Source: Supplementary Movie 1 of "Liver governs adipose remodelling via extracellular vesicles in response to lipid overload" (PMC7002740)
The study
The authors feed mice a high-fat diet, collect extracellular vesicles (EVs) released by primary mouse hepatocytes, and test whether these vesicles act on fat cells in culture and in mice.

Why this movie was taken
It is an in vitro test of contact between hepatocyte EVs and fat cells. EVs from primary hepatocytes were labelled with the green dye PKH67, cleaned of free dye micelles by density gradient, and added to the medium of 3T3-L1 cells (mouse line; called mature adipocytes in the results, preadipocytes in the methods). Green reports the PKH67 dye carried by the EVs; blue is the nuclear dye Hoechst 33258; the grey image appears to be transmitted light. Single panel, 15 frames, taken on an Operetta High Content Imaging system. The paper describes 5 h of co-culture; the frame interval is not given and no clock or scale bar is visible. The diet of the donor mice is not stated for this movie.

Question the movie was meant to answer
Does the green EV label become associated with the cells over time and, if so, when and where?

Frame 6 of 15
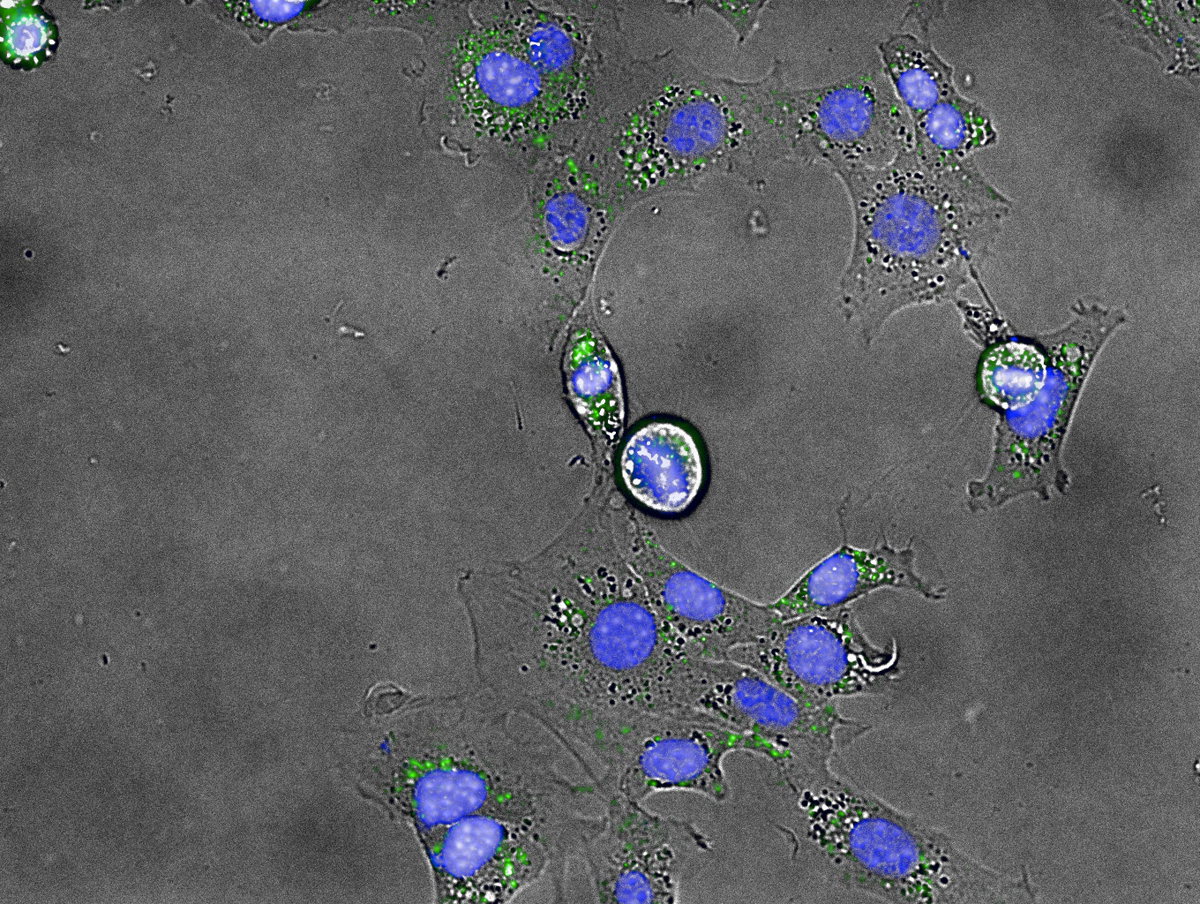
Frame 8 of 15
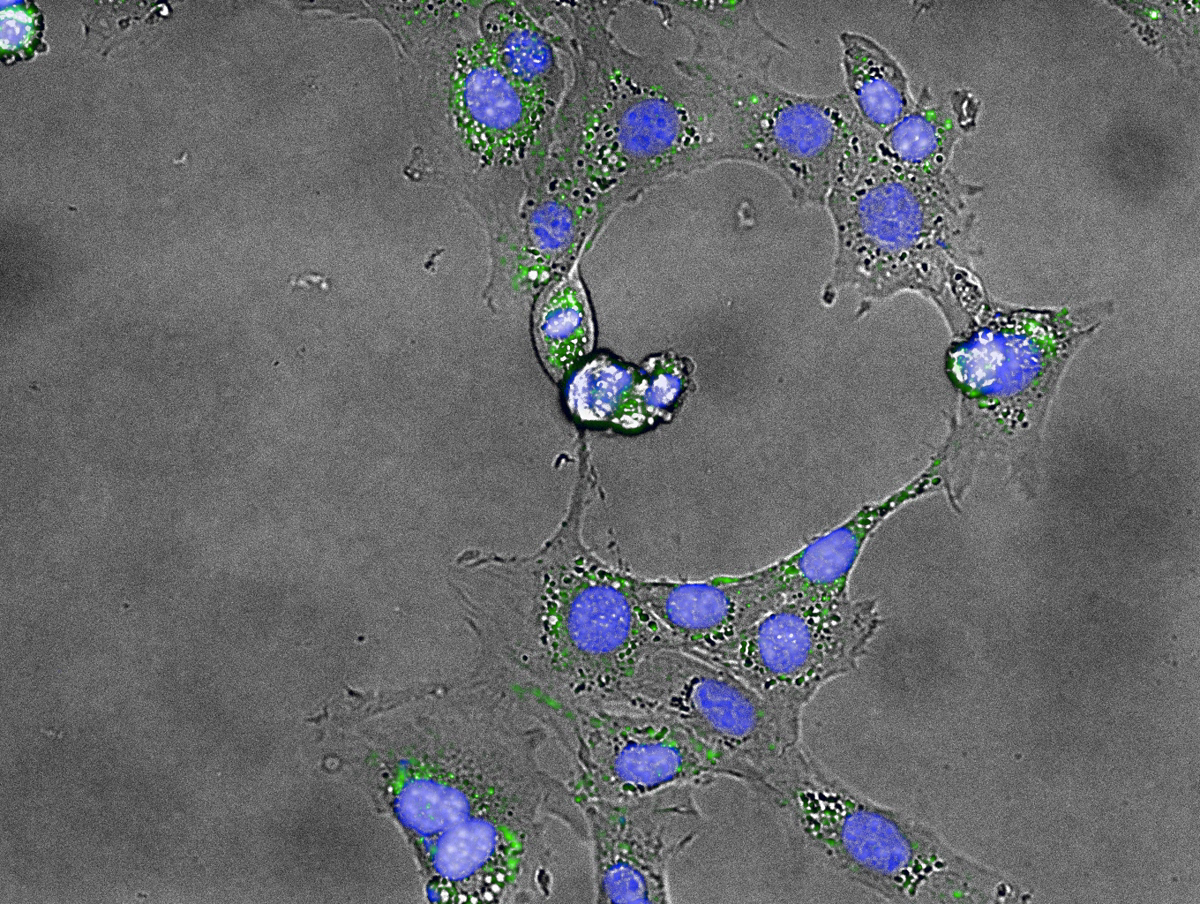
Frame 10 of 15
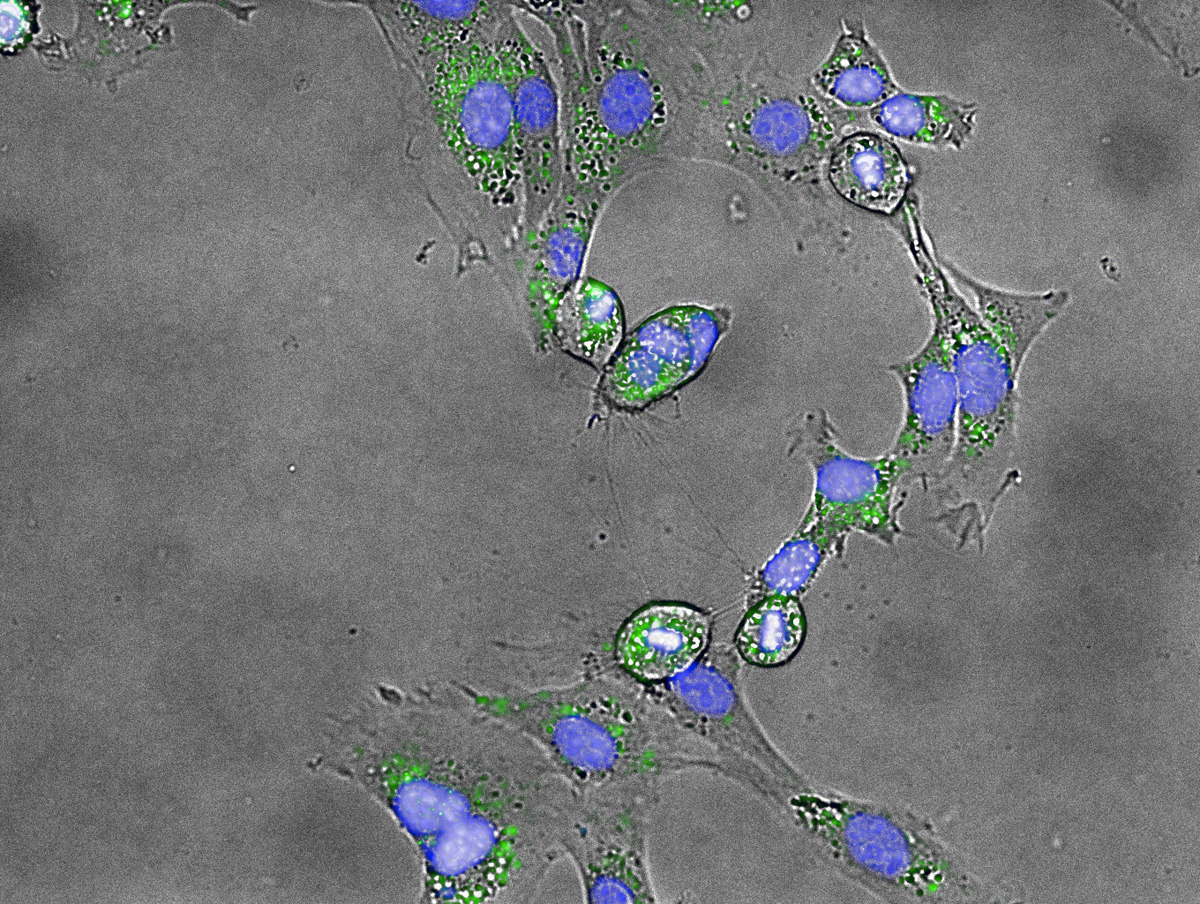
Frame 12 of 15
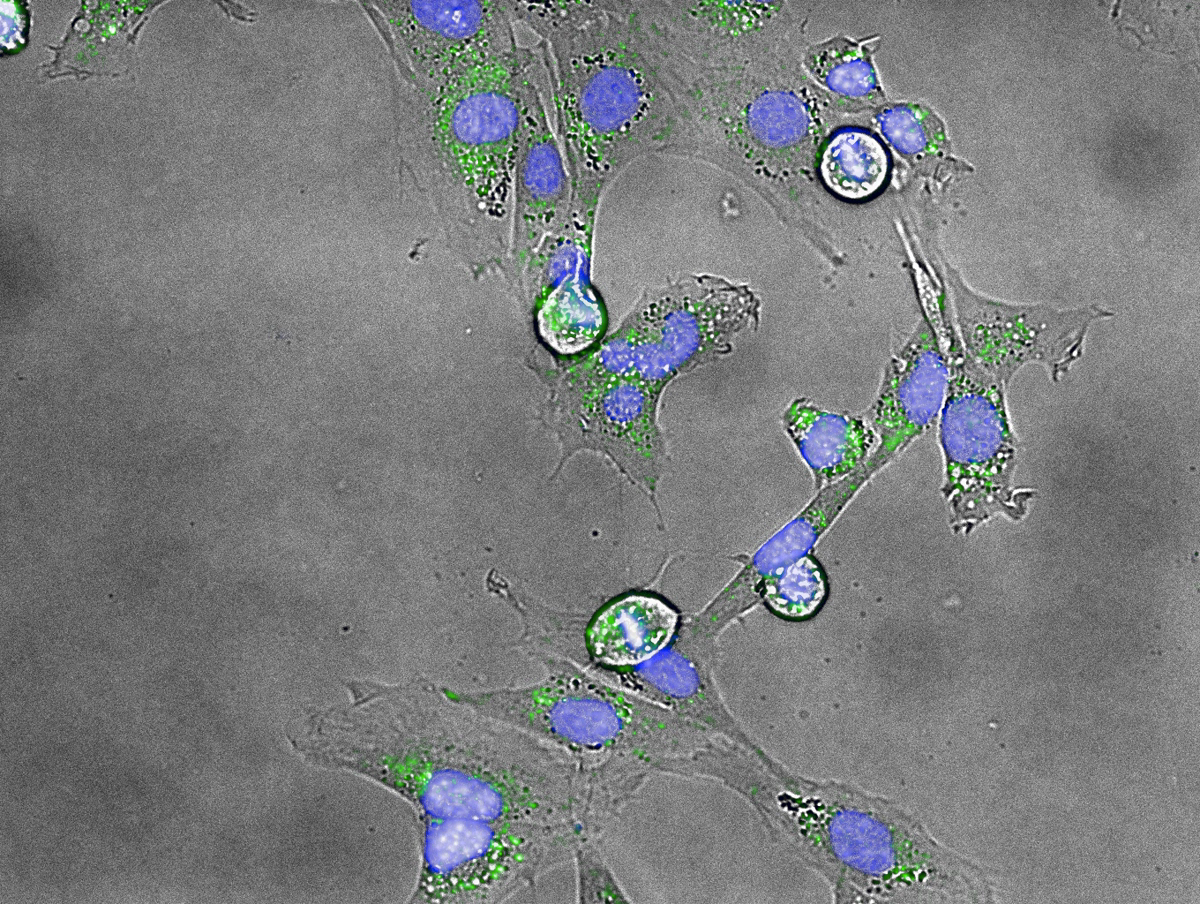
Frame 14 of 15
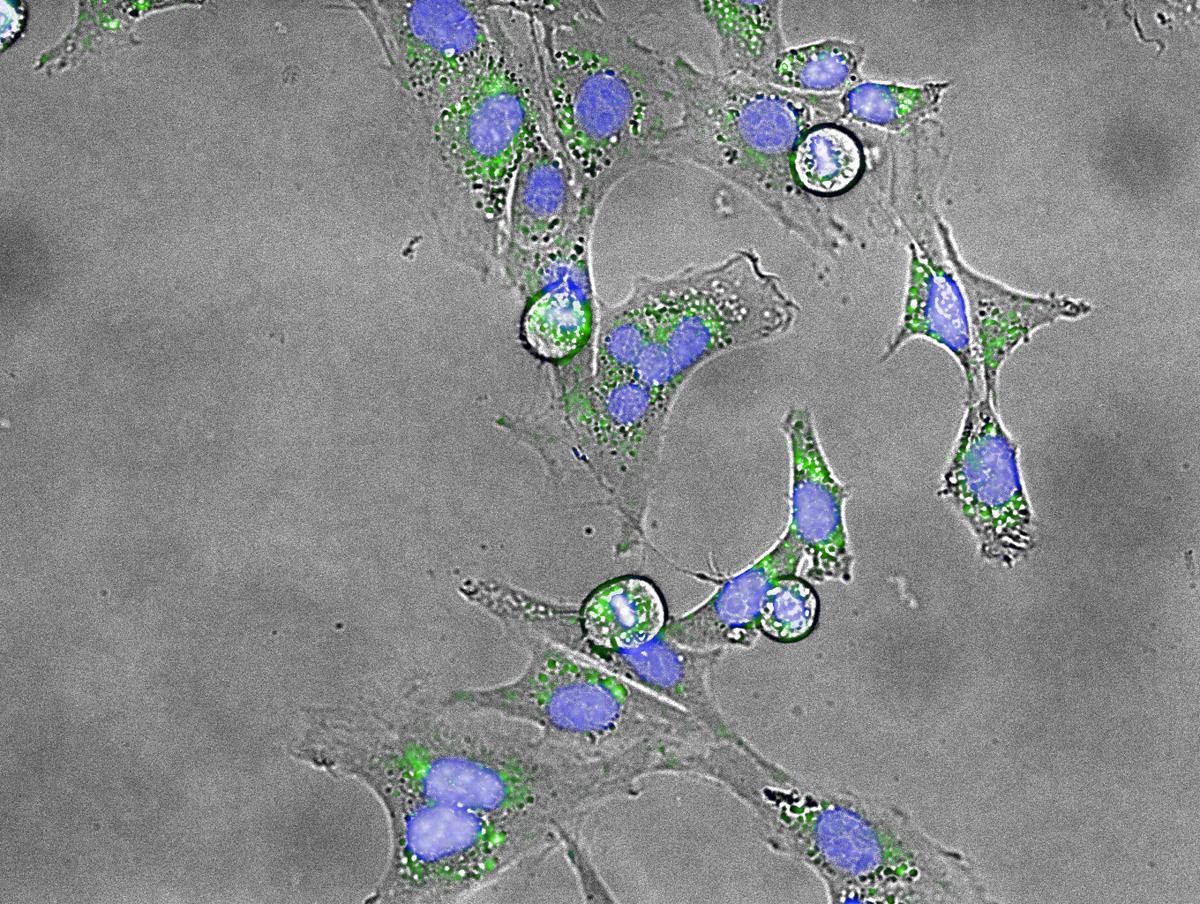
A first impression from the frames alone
A binucleate cell enters mitosis, partly splits, fuses back and emerges with four nuclei. Seen: two touching nuclei become one condensed mass (frames 5-7), two unequal blebbing lobes appear in frame 8, three chromatin masses in frame 9, one smooth oval in frame 10, and four nuclei in apparently shared cytoplasm by frame 11, retained to frame 15. Established: a binucleate cell can carry twice the usual centrosomes and build a multipolar spindle, and cleavage furrows can regress. Inference: four nuclei fit a roughly tetrapolar segregation with furrow regression. This would be a live route for raising ploidy in this line, and the lobes coming back together suggest the furrow went some way before failing.

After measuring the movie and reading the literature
Two-nucleus cell fails to divide, gains four nuclei
In one filmed cell of a mouse fat-cell line, a cell with two nuclei rounded up as if to divide, pinched into uneven lobes, and flattened again with four smaller nuclei, apparently as one cell.

What a cell with two nuclei does at its next division decides whether it sorts its genome into daughters or gathers more nuclei. One such cell enters mitosis in this movie, so the claim rests on n = 1. The tests that would settle it, spindle and membrane labels, calibrated DNA and controls without vesicles, dye or strong light, cannot be run on this file. The one border test that could be run, transmitted-light profiles between nuclei, was inconclusive: internal lines ranged over 46-123 grey levels and outer edges over 104-157.

The first reader's sequence is there. For four frames two touching nuclei, each the size of a typical nucleus in the field, lie in one spread cytoplasm. The cell rounds up with a single chromatin mass (frames 5-7), appears as two unequal blebbing lobes (8), shows three masses (9), becomes one smooth oval (10), and spreads with four nuclei in all five remaining frames. By eye it has one outline. Measured against other nuclei in the same frame, its total blue signal is 2.0-2.2 before and 1.9-2.3 after, while each nucleus falls from about one unit to 0.36-0.72. So the cell seems to have kept its chromatin and split it into four unequal nuclei.

A multipolar mitosis with a regressing furrow is the simplest reading. A bipolar division followed by lobulation remains possible: frames 6-7 look like one plate, frame 8 has two masses, and the final nuclei are unequal. Two apposed daughters are not strictly excluded. 'Raising ploidy' is not shown, since a binucleate cell is already tetraploid.

The cause is untested. Five other cells were in mitosis between frames 5 and 15 and none was seen to divide; four were still rounded when the movie ended and one flattened without gaining a nucleus. That leans towards dye or light stress, which is known to disturb mitosis, but truncation may explain much of it, a pair at frames 1-2 may have just divided, and the target itself did not arrest. Nothing links the event to the vesicles.

The source paper uses the movie only for vesicle entry; Figs 5a and 6g, Supplementary Fig. 6a and the peer review figures do not address division. Failed division of binucleate cells is already filmed in human cells, multipolar mitosis in binucleate 3T3 cells, and binucleate 3T3-L1 cells are described. What remains is one clear example in this line, of low interest.

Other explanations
(a) Bipolar anaphase, furrow failure, then nuclear lobulation or fragmentation: about 15%. For: frames 6-7 look like a single plate; two or three nuclei overlap; frame 8 shows only two masses; the four nuclei are unequal (0.37-0.72 of a reference nucleus in frame 11). Against: three masses by frame 9, four smooth nuclei in 5 of 5 later frames, no tiny fragments resolved. 
(b) Two apposed daughters, each with two nuclei: about 8%. For: no membrane marker, inconclusive border profiles. Against: one smooth oval at frame 10 and one outline by eye at 11-15. 
(c) Two adjacent cells, or a neighbour's nucleus joining: about 2%. Against: one rounded cell in frames 5-7, neighbour separately tracked, relative blue sum not raised in frames 11-13 (2.01, 1.86, 1.99 against 2.03-2.19); the later 2.22 and 2.32 are slightly high. 
Cause of the failure, all untested: dye/light stress about 50%; ordinary instability of a spontaneous binucleate cell about 35%; lipid droplets obstructing the cytoskeleton, as PMC5407891 proposes, about 10%; hepatocyte EVs about 5%.

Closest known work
Nearest by mechanism: PMC5355243 (opened), live imaging of human HBEC and MeT5A cells with asbestos; records cytokinesis failure from mitoses of binucleated cells and incomplete multipolar mitoses. Same kind of event; different cells and insult. 
Nearest by cell type: PMC5407891 (opened), live differentiated 3T3-L1; lipid-filled cells divide, binucleate cells are seen, cytokinesis failure is suggested. In the passages read it does not film a binucleate cell becoming four-nucleate. 
PMC3208627 (opened), drug-induced binucleate mouse cells filmed; 88-94% of binucleate MEFs enter mitosis and 15-18% of control 3T3 tetraploid mitoses are multipolar. Daughters form in the cases described. 
PMC10620154 (opened): strong light prolongs mitosis. PMC10509460 (opened): SiR-Hoechst with light obstructs segregation and cytokinesis; related dye, not Hoechst 33258. 
Abstract only, not opened: PMC4891019, PMC11090133. 
Left as new: one example of the two-to-four-nuclei outcome in a 3T3-L1 cell; no new mechanism.

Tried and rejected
Absolute DNA from blue: rejected, overlay is display-scaled and fading (median 121 to 80; raw sums about 610,000 falling to 430,000). Replaced by a same-frame ratio to other nuclei, which is relative only. Internal border profiles: run, overlapping ranges, inconclusive. Minutes: rejected; no clock and Fig. 5a not matched (about 21 min per frame only if the 15 frames span 5 h). Repeated frames: none. Positive control for completed division: none certain. The lower pair in frames 1-2 is ambiguous, and the upper-right rounded cell of frames 2-4 overlaps a neighbour and ends as two cells, as there were two nuclei in frame 1, so it is not a division. My first version said that no other dividing cell in the field finished and placed 60% on dye or light; both are now narrowed.

